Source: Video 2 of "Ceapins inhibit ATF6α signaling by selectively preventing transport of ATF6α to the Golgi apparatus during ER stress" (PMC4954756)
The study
The authors use cultured human cells to study ATF6α, a transmembrane protein that acts as a sensor of endoplasmic reticulum (ER) stress. They follow a fluorescently tagged version of it in live cells given an ER stressor, small-molecule compounds that act on ATF6α signalling, or both.

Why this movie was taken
It is the stressor-alone condition, to be compared with vehicle-treated and compound-treated cells. U2-OS (human osteosarcoma) cells stably express GFP-ATF6α at low level. They are treated with 100 nM thapsigargin, which inhibits the ER calcium pump; no other compound is added. The single greyscale channel is GFP (488 nm excitation), showing where the tagged protein, or any piece of it that keeps the tag, is located. There is no separate marker for any organelle. One panel, spinning disk confocal, 37 °C, one frame per minute. The printed clock runs from −6 to 138 min; 0 is the last frame before the stressor was added. No scale bar is shown.

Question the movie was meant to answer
Does the distribution of GFP-ATF6α in the cells change after the stressor is added, and if so how and when?

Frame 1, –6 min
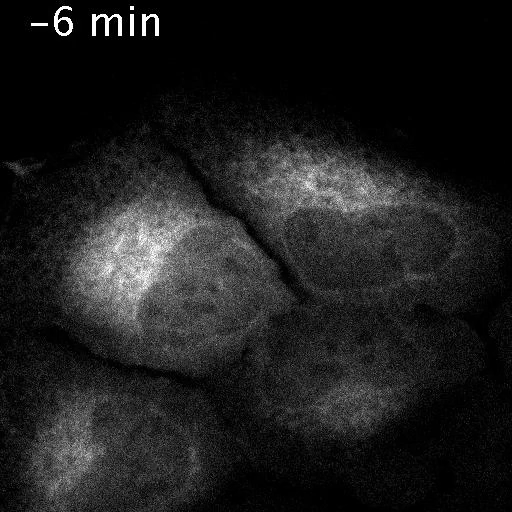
These U2-OS cells hold ATF6α in the ER membrane as a dormant sensor of protein-folding stress. From other work, its luminal domain senses trouble in the ER, partly through loss of the chaperone BiP and reduction of its disulfides, while its cytosolic N-terminal part is a latent transcription factor. Once activated, ATF6α travels in COPII vesicles to the Golgi, where the proteases S1P and S2P cut it, and the freed N-terminal fragment enters the nucleus to induce chaperone genes. The construct's name suggests GFP sits on that N-terminal end, so the tag should report each step. Thapsigargin will block the ER calcium pump, draining the luminal calcium that chaperones need.

Before the stressor, most of the sensor appears to be in the ER: GFP-ATF6α forms a diffuse, faintly reticular mass beside each nucleus, thins toward the periphery and traces a fine rim along the nuclear envelope, which is continuous with the ER. No compact Golgi-like cluster stands out, though without a marker I can't exclude some Golgi protein within the dense juxtanuclear region. Nuclei are dimmer than this region, with darker patches that are probably nucleoli. The weak nuclear haze, clearest in the brightest cell, could be a little basal cleaved fragment or out-of-focus ER light. Expression varies between neighbours, so each cell is best judged against itself.

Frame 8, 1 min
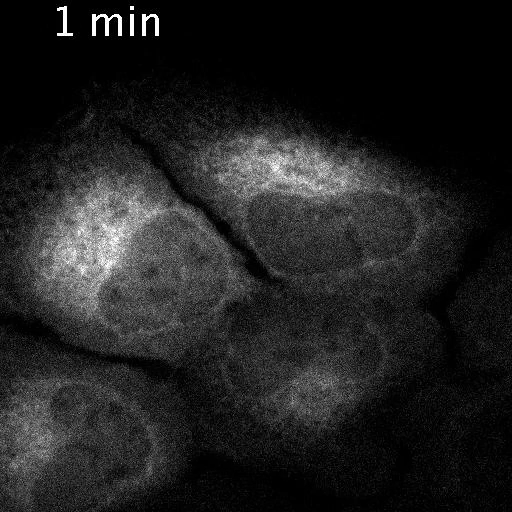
ATF6α stays in the ER through the untreated minutes and into the first minute of thapsigargin. In every cell GFP-ATF6α keeps its juxtanuclear reticular mass and nuclear-envelope rim, with no new Golgi-like cluster and no nuclear gain. The dimmer central cell has a rounded patch beside its nucleus, but it was there before the drug, so it is baseline. The nuclear rims look sharper at 1 min because the field and probably the focal plane shifted around drug addition, so this isn't recruitment to the envelope.

The lack of response is expected: pump inhibition lets ER calcium leak out over minutes, and chaperone failure, ATF6α release and vesicle export must follow. The stable baseline means later redistribution can't be put down to steady drift before the drug.

In the brightest nucleus, the probable nucleoli still stand out dark against the haze, suggesting that some of it is truly nucleoplasmic, perhaps basal fragment or autofluorescence, rather than all out-of-focus ER.

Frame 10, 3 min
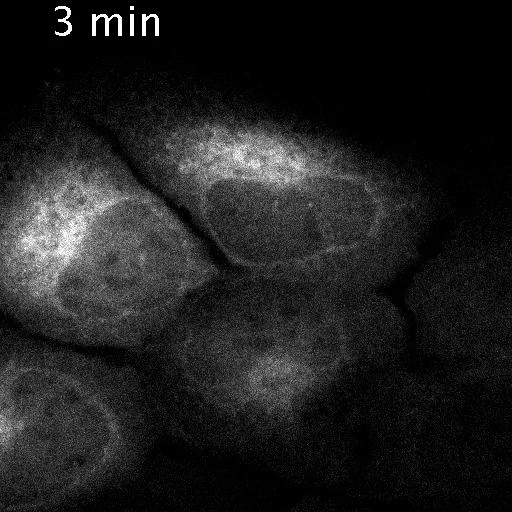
ATF6α is still held in the ER three minutes into thapsigargin: GFP-ATF6α keeps its reticular juxtanuclear mass and nuclear-envelope rim in each cell, and no compact Golgi-like cluster or nuclear gain appears. The mass beside the brightest nucleus looks slightly coarser at 3 min, but the envelope rims blur and then sharpen over the same interval, so a change of focus explains this better than sensor gathering at ER exit sites.

From other work, pump block empties ER calcium within minutes. The pool is therefore probably already falling here, although this reporter can't show calcium. The lack of movement fits a sensor that responds to the later failure of chaperones and folding rather than to calcium loss at once.

In the upper cell, a faint line crosses the nucleus where its two lobes meet, probably a fold of the envelope carrying ER-resident ATF6α. The lobes were already distinguishable at 1 min, so the line isn't a drug response.

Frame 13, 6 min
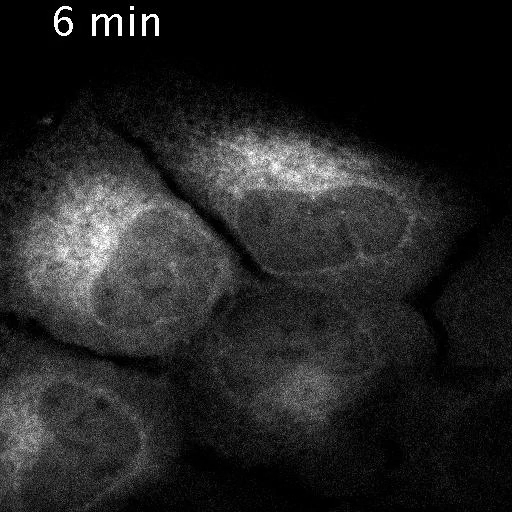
ATF6α remains in the ER six minutes into thapsigargin, so the stress has not yet produced visible export to the Golgi. In each cell GFP-ATF6α keeps its broad reticular mass and nuclear-envelope rim, and no nucleus brightens relative to its own cytoplasm. The slight coarsening noted at 3 min beside the brightest nucleus hasn't built into discrete puncta, which further weakens the idea of sensor gathering at exit sites. All the cells shift together, which is field drift rather than migration.

Underneath, ER calcium is probably falling further, but ATF6α may still be largely bound by BiP or otherwise held back. Small amounts of the sensor could already be leaving in vesicles too few or too dim to see here.

A small bright fleck inside the brightest nucleus persists and moves with it. It is probably an envelope infolding carrying ER-resident sensor, like the line in the upper nucleus, rather than newly imported fragment, which should spread through the nucleoplasm.

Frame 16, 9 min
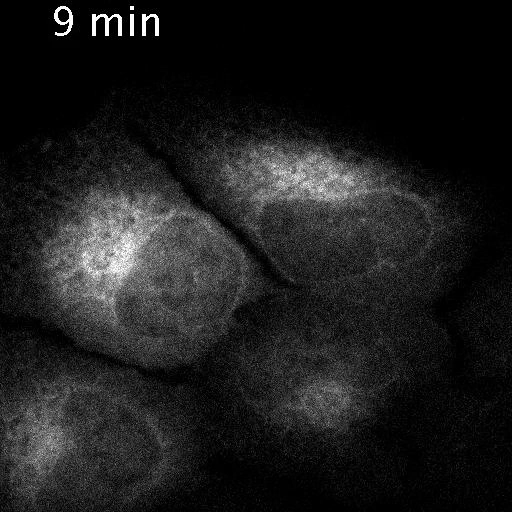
ATF6α may be starting to concentrate beside the nucleus nine minutes into thapsigargin, though most of it is still in the ER. In the brightest cell, GFP-ATF6α now peaks in a tighter, partly ring-like patch against the nucleus while the surrounding reticulum looks fainter. In the dim central cell, the rounded patch seen before the drug stands out more clearly from its surroundings. The upper cell keeps its broad reticular mass.

If real, this would fit the first sensor molecules escaping ER retention and reaching the Golgi, which commonly sits beside the nucleus. But the focal plane has also changed: the fold across the upper nucleus and the probable nucleoli have blurred. A different slice through dense ER could look the same, so the patches need to persist and intensify to count as export.

No nucleus clearly gains signal relative to its earlier haze, so cleavage and import of the N-terminal fragment are not evident.

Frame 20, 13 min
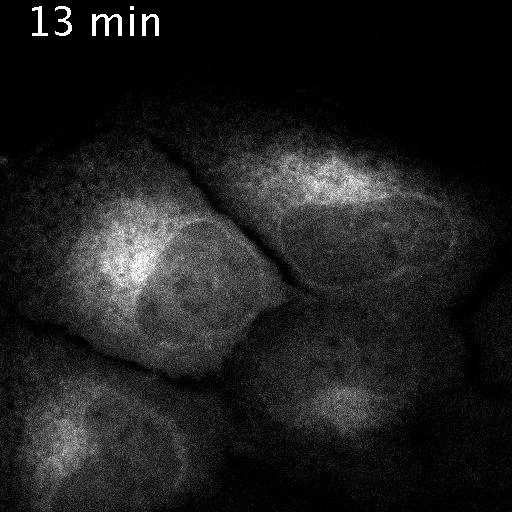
ATF6α is still mostly in the ER thirteen minutes into thapsigargin, but the possible export raised at 9 min now has better support in one cell. The dim central cell's rounded patch of GFP-ATF6α keeps tightening, to about two-thirds of its pre-drug area, and is slightly brighter than before the drug, while the reticulum around it thins. That is what sensor collecting in a Golgi beside the nucleus should look like, though focus has also changed.

The other cells are less clear. In the brightest cell, the concentration against the nucleus persists, but its ring-like form merges into a smoother peak that grades into the surrounding reticulum. The upper cell's mass peaks more strongly beside its nucleus without forming a compact ribbon. Some sensor may be entering the Golgi within these dense regions, where it can't be separated from ER.

Envelope rims remain, so ER-resident sensor isn't visibly depleted. Probable nucleoli now show as dark spots in several nuclei, including the central one. With no clear rise in nucleoplasmic signal, a better-placed focal plane explains this more simply than imported fragment. Release from ER retention is probably still limiting.

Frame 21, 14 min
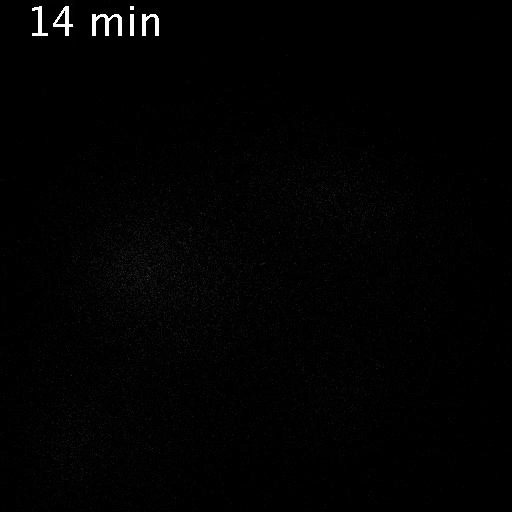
ATF6α can't be followed at 14 min, and the near-complete loss of GFP signal is almost certainly not a stress response. All the cells go dark together within one minute, whereas export, cleavage or degradation of the sensor would proceed at each cell's own pace. Cleavage in the Golgi should also move the tagged fragment rather than erase it. A lapse in focus, perhaps with reduced illumination, explains this better, because nuclear rims, probable nucleoli and the dark gaps between cells vanish as well.

The little GFP-ATF6α still detectable lies as broad, blurred mounds where the brightest, upper and lower-left cells had their juxtanuclear ER, so nothing suggests a wholesale shift. Finer changes, such as sensor entering the Golgi or fragment reaching the nucleus, can't be judged here. Calcium depletion and chaperone failure are probably continuing unseen, and the export question from 9 and 13 min stays open until signal returns.

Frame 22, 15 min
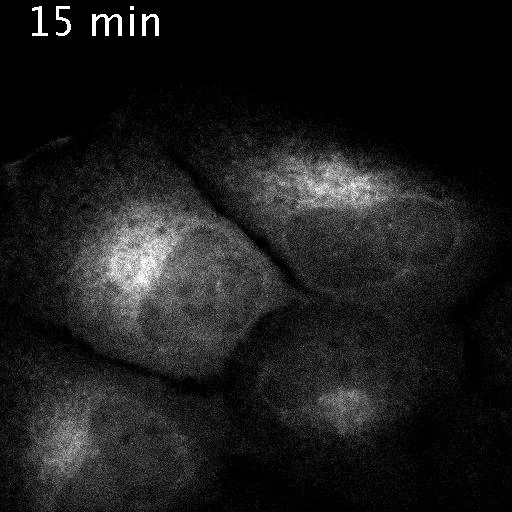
ATF6α is back in view, which confirms that the blackout at 14 min was a lapse in imaging: every cell recovers together within a minute, far too fast for the sensor to be resynthesised. Most of the sensor is still in the ER, and GFP-ATF6α again marks the nuclear-envelope rims, most clearly in the upper cell, and the reticulum around them.

Export to the Golgi has probably begun in the dim central cell. Its juxtanuclear patch has shrunk to about half its pre-drug area and become about a quarter brighter, while the cytoplasm around it has dimmed. The patch existed before the drug, so the change is likely to be sensor arriving in a Golgi that already held some. The other cells lag: the brightest cell's peak is tighter but still grades into the surrounding ER, and the upper cell has a coarse, textured band rather than a separate ribbon. In those two, a changed focal plane could still account for the difference.

The brightest nucleus keeps its haze, dark probable nucleoli and small fleck, without a convincing gain over its earlier level, so fragment import isn't evident. ER calcium is probably well depleted by now, leaving the slower steps of ATF6α release and transport to set the pace.

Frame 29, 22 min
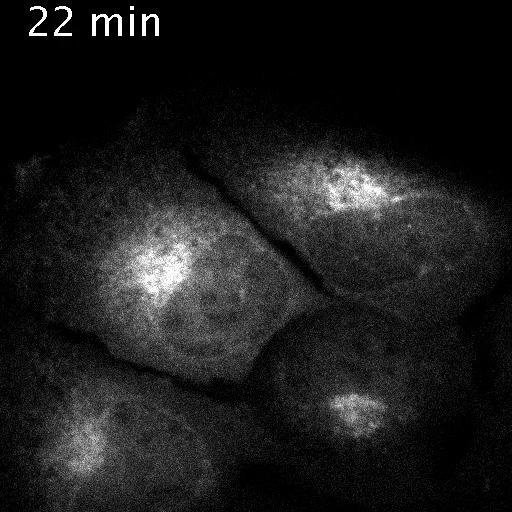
ATF6α is now leaving the ER and gathering in what is almost certainly the Golgi, resolving the export question in favour of a real response by about 20 min of thapsigargin. In the upper cell, GFP-ATF6α's broad band condenses over several minutes into a compact network with dark holes against the nucleus. In the brightest cell, the juxtanuclear peak tightens while the surrounding reticulum dims, as expected if sensor moves from one pool to the other. The central cell's patch brightens and becomes ribbon-like, so its pre-drug patch was probably Golgi already holding some sensor. The lower-left cell changes less.

This gradual build-up, with nuclear outlines and probable nucleoli still visible, is hard to blame on focus. Underneath, calcium loss has probably crippled ER chaperones, freeing ATF6α for COPII export.

Nuclei show no clear gain and probable nucleoli stay dark within the earlier haze. Arrival therefore seems to be outpacing cleavage and fragment import, although a small amount of cleavage would be missed.

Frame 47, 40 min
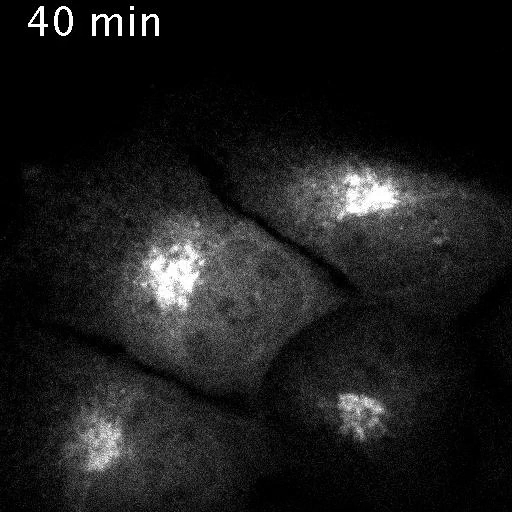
ATF6α is now moving from the ER into the Golgi in all four cells. In the brightest cell, GFP-ATF6α's fuzzy juxtanuclear peak resolves into a sharply bounded, lumpy cluster, mostly by about 34 min, while the surrounding reticulum fades. The upper cell's network becomes denser and the central cell's patch sharpens into branching segments. The lower-left cell, which lagged at 22 min, now forms its own compact cluster. The lumps are probably segments of Golgi ribbon filling with sensor. Later accumulation is hard to gauge because the brightest clusters saturate the display.

Export probably continues because drained ER calcium keeps chaperones from restraining ATF6α. The persistent Golgi pool suggests that arrival still exceeds S1P and S2P cleavage.

In the brightest cell, the nuclear outline is fading into a haze nearly matching the nearby cytoplasm, with probable nucleoli standing out dark. This could be the first cleaved fragment entering the nucleus, but loss of sensor from the envelope and ER, or a focus change, could look the same. The other nuclei show no clear gain.

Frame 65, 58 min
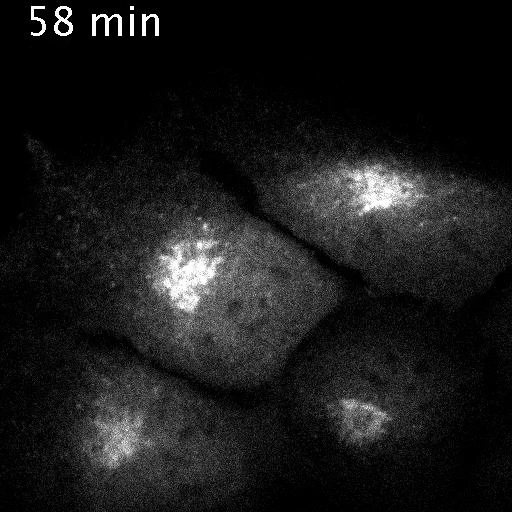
ATF6α may now be reaching the nucleus as cleaved fragment, while the Golgi has begun to lose sensor in some cells. Between 40 and 58 min, the nuclear GFP-ATF6α haze rises by about a fifth to a quarter in the brightest and upper cells, a little less in the lower-left one, and the envelope outlines fade while probable nucleoli stay dark. The central nucleus doesn't gain, so this isn't a general brightening. Imported N-terminal fragment is the simplest explanation, but sensor leaving the envelope would also erase the rims, and a change in focal plane or cell thickness could brighten the interior.

Golgi pools persist in all four cells, so S1P and S2P haven't emptied them. The dim central cell's pool has fallen steadily from its peak and now stands out by about a quarter less, as its ribbon opens into a ring-like outline. The lower-left cluster also loses contrast. Cleavage, onward transport or both may be overtaking arrival there, although bleaching could contribute. The upper cluster's softening is slighter and may be focus.

Sparse puncta have appeared at the brightest cell's periphery since about 50 min. They may be transport carriers or endosomes; their identity is unproven.

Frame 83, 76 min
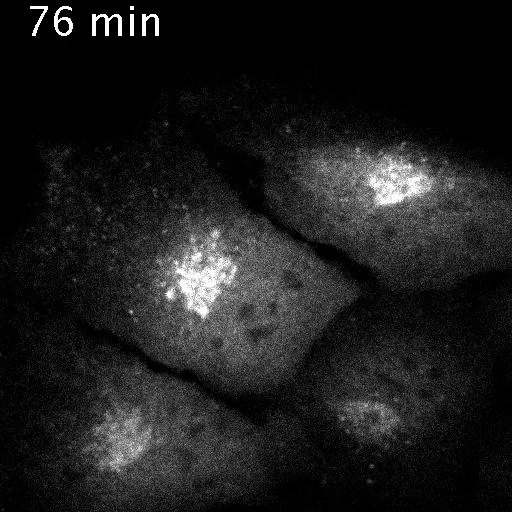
ATF6α is still passing through the Golgi, and three nuclei now hold clearly more GFP than before stress. The rise over the pre-drug level is about 30% in the brightest nucleus, 40% in the lower-left and 60–70% in the upper one. Each is filled with haze, lacks a clear rim and shows dark probable nucleoli. The central nucleus has the same look but no more signal than it began with. Soluble N-terminal fragment would explain the gain, but the appearance doesn't prove cleavage. In the same study's cells given thapsigargin with Ceapin-A1, nuclei also look hazy and rimless at a similar time, although Ceapins keep ATF6α from leaving the ER (PMC4954757). Depletion of the surrounding ER, or changes in cell thickness or focus, may therefore contribute.

The cells differ in Golgi balance. The central cell's pool keeps fading at a slowing pace, to about half its peak contrast, perhaps because S1P and S2P clear sensor faster than the ER supplies it. The lower-left pool also weakens. The upper cluster sharpens again without recovering much brightness, and the brightest stays saturated but looks more granular.

Puncta become more numerous toward the brightest cell's periphery, and a few appear near the central Golgi. They could be post-Golgi carriers or endolysosomes holding uncleaved sensor.

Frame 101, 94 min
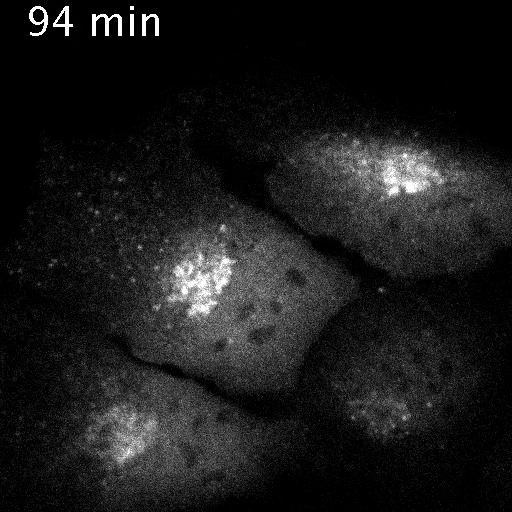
ATF6α is now in something like a steady flow: the ER probably keeps feeding the Golgi while the nuclear pool holds. In the brightest cell, GFP-ATF6α haze in the nucleus stays level and exceeds the thin cytoplasm beyond the Golgi, while probable nucleoli stay crisply excluded. The lower-left nucleus brightens slightly and shows the same pattern more clearly than before, and the dim central nucleus begins to recover signal too. Soluble fragment fits this, although cells in which a Ceapin holds ATF6α in the ER also develop hazy nuclei, so the nuclear signal isn't specific to cleavage.

The Golgi pools follow different courses. The central cell's ribbon breaks into faint segments and spots and stands out barely more than its patch did before the drug, so most of the sensor it gained has gone. The brightest and upper clusters persist and become more granular. Their dimmer look at 94 min is shared by the whole field and alternates from one minute to the next, so it isn't a sign of emptying. The lower-left cluster also holds.

Discrete puncta are now numerous across the brightest cell's periphery and beside the upper Golgi. Some sensor is probably leaving the Golgi uncleaved, perhaps toward endolysosomes, though retrograde carriers remain possible.

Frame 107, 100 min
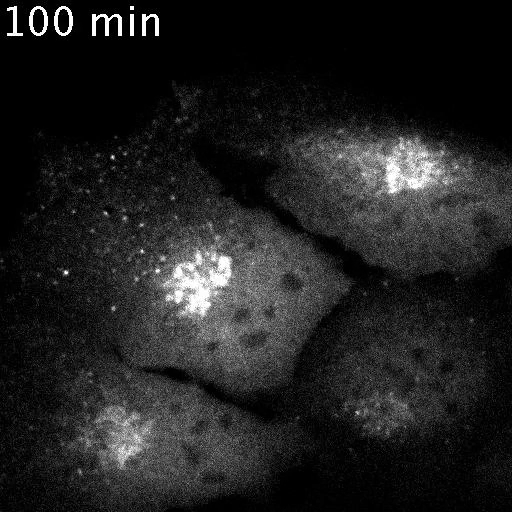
ATF6α remains distributed between Golgi, nucleus and vesicles, with little net change over these six minutes. The brightest cell's Golgi still saturates, and the upper and lower-left pools hold too, so sensor is probably arriving about as fast as S1P, S2P and onward traffic remove it. The central cell's Golgi stays faint, consistent with its earlier loss.

Nuclear GFP haze persists, and probable nucleoli are clearly excluded in the brightest, lower-left and central nuclei. That fits a standing pool of soluble N-terminal fragment, with import perhaps balanced by turnover, because the released fragment is short-lived in other work (PMC11286266). In the brightest cell the haze is strongest on the side facing the Golgi, so some of it may be light from the Golgi above or below the plane.

Puncta in the brightest cell's periphery change pattern from minute to minute, as expected of mobile vesicles. They look brighter from about 98 to 100 min, but so does the whole field, so this doesn't show more sensor entering them. Continued traffic of uncleaved sensor to post-Golgi or endolysosomal vesicles is a reasonable guess.

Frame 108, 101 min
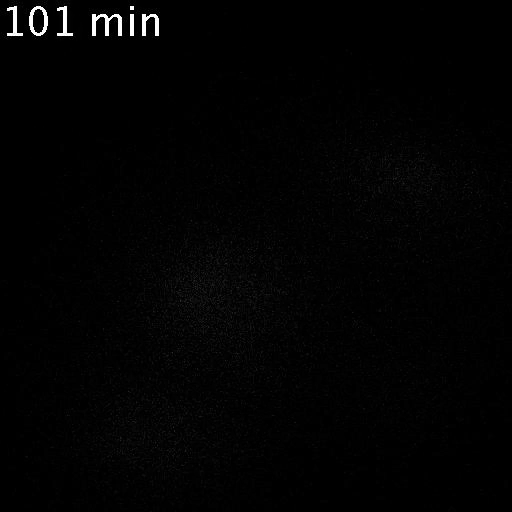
ATF6α can't be followed at 101 min. Nearly all GFP signal disappears from every cell within one minute, as it did at 14 min, and this is almost certainly another lapse in focus or illumination rather than a late burst of cleavage or degradation. S1P and S2P would shift the tagged fragment from Golgi to nucleus at each cell's own pace. They would not dim Golgi, nuclei and peripheral puncta together, or erase the dark gaps between cells.

The little GFP-ATF6α still detectable forms broad, blurred mounds centred roughly where the brightest, upper and lower-left cells held their Golgi pools at 100 min. That gives no sign that these pools have suddenly dispersed. The central cell, already depleted, shows no distinct mound.

Export, cleavage and vesicle traffic are probably continuing unseen. Whether the Golgi, nuclear and vesicular pools are holding steady must wait until signal returns.

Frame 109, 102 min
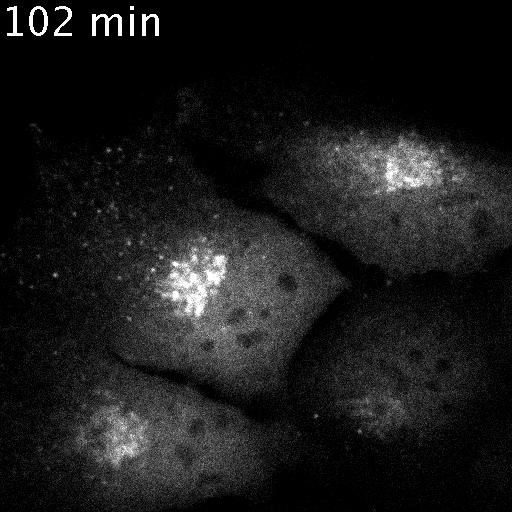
ATF6α is back in view with its three-way distribution intact: Golgi, nucleus and peripheral puncta. The simultaneous recovery of all four cells within a minute confirms that 101 min was an imaging lapse, because neither resynthesis nor transport could rebuild these pools so fast.

GFP-ATF6α still fills the brightest cell's lumpy Golgi cluster and the upper and lower-left clusters, while the central cell keeps only a faint patch. Export from the stressed ER is therefore probably still supplying the Golgi, with sensor cleared further in the central cell by cleavage, onward transport or both.

The brightest nucleus holds a haze stronger than the cell's outlying cytoplasm, with probable nucleoli excluded and no envelope rim. The haze falls off steadily away from the Golgi side. Soluble N-terminal fragment should fill the nucleoplasm more evenly, so out-of-focus Golgi light or a thicker cell centre probably adds to whatever fragment is present. In the upper nucleus, a thin dark streak may be an envelope fold, now depleted of sensor and excluding fragment, though its match to the early bright line is uncertain.

Peripheral puncta also persist, in much the same number as before the lapse.

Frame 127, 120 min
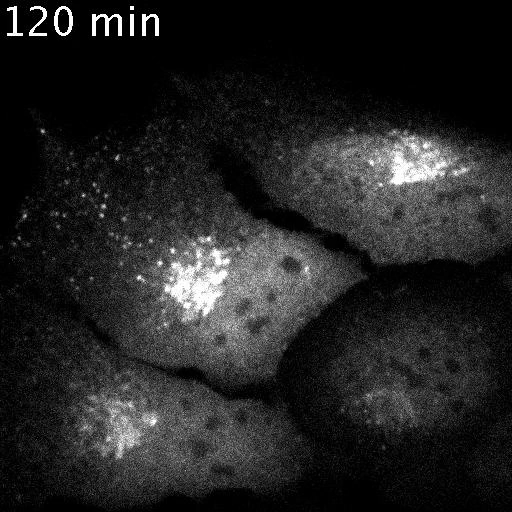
ATF6α's flow through the Golgi continues two hours into thapsigargin, and the brightest nucleus gains more signal. Its GFP-ATF6α haze rises by roughly a tenth to a fifth between about 108 and 120 min, most on the side facing the Golgi, while cytoplasm beyond the Golgi doesn't follow and probable nucleoli stay dark. The dim central nucleus barely changes, so a general brightening is unlikely to explain it all. New fragment is a fair explanation, with supply matching or exceeding turnover. However, the gradient toward the Golgi suggests that out-of-focus Golgi light or thickening of the cell centre contributes. Nuclei also brighten late in cells given thapsigargin with Ceapin-A1, so the gain can't be assigned to cleavage alone.

The ER must still be supplying sensor, or clearance must be slow, because the brightest and upper Golgi pools remain strong. The upper one looks slightly more compact. The central cell's pool stays depleted.

From about 114 min, the brightest cell's Golgi edge looks more beaded, with rounded spots just outside it. These could be ribbon segments separating or endolysosomes gathering nearby. Peripheral puncta keep rearranging, but their number hasn't clearly risen, so continued post-Golgi traffic is better supported than steady accumulation.

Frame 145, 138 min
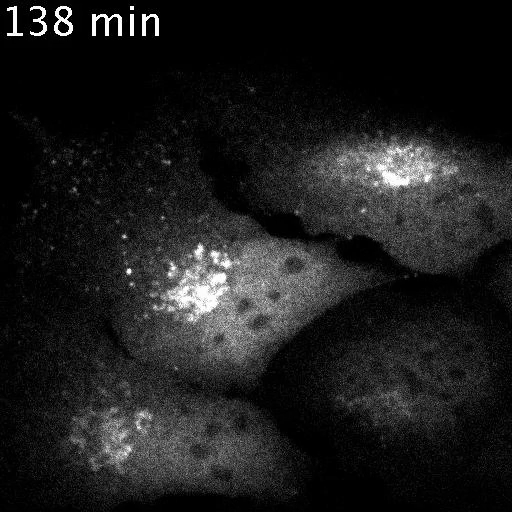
ATF6α is still spread between Golgi, nucleus and vesicles at the end of the movie, while two Golgi pools become more open. In the brightest cell, gaps widen between GFP-ATF6α lumps, mainly from about 129 min. The lower-left cluster loosens into curved, ring-like pieces by 138 min. Because these pieces stay beside the nucleus, separating or swollen ribbon segments now seem likelier than endolysosomes gathering there, perhaps from prolonged stress or altered Golgi calcium. The upper pool stays strong beside its nucleus.

Nuclear haze in the brightest cell levels off, with probable nucleoli excluded, as expected if fragment import and turnover roughly balance. The central nucleus and its faint Golgi remnant also hold, with nucleoli still distinct. That remnant stands out about as much as the patch did before the drug.

Peripheral puncta keep rearranging without a lasting change in number. They and everything else look fainter in the last frame only, so this isn't a loss of vesicles.

Overall, thapsigargin moves ATF6α from ER to Golgi, starting at about 9–15 min in the central cell and clear in three cells by 22 min. Nuclear signal rises from about 50 min and probably includes cleaved fragment, though the movie can't prove it. The Golgi never fully empties, suggesting continued supply, slow cleavage or both.

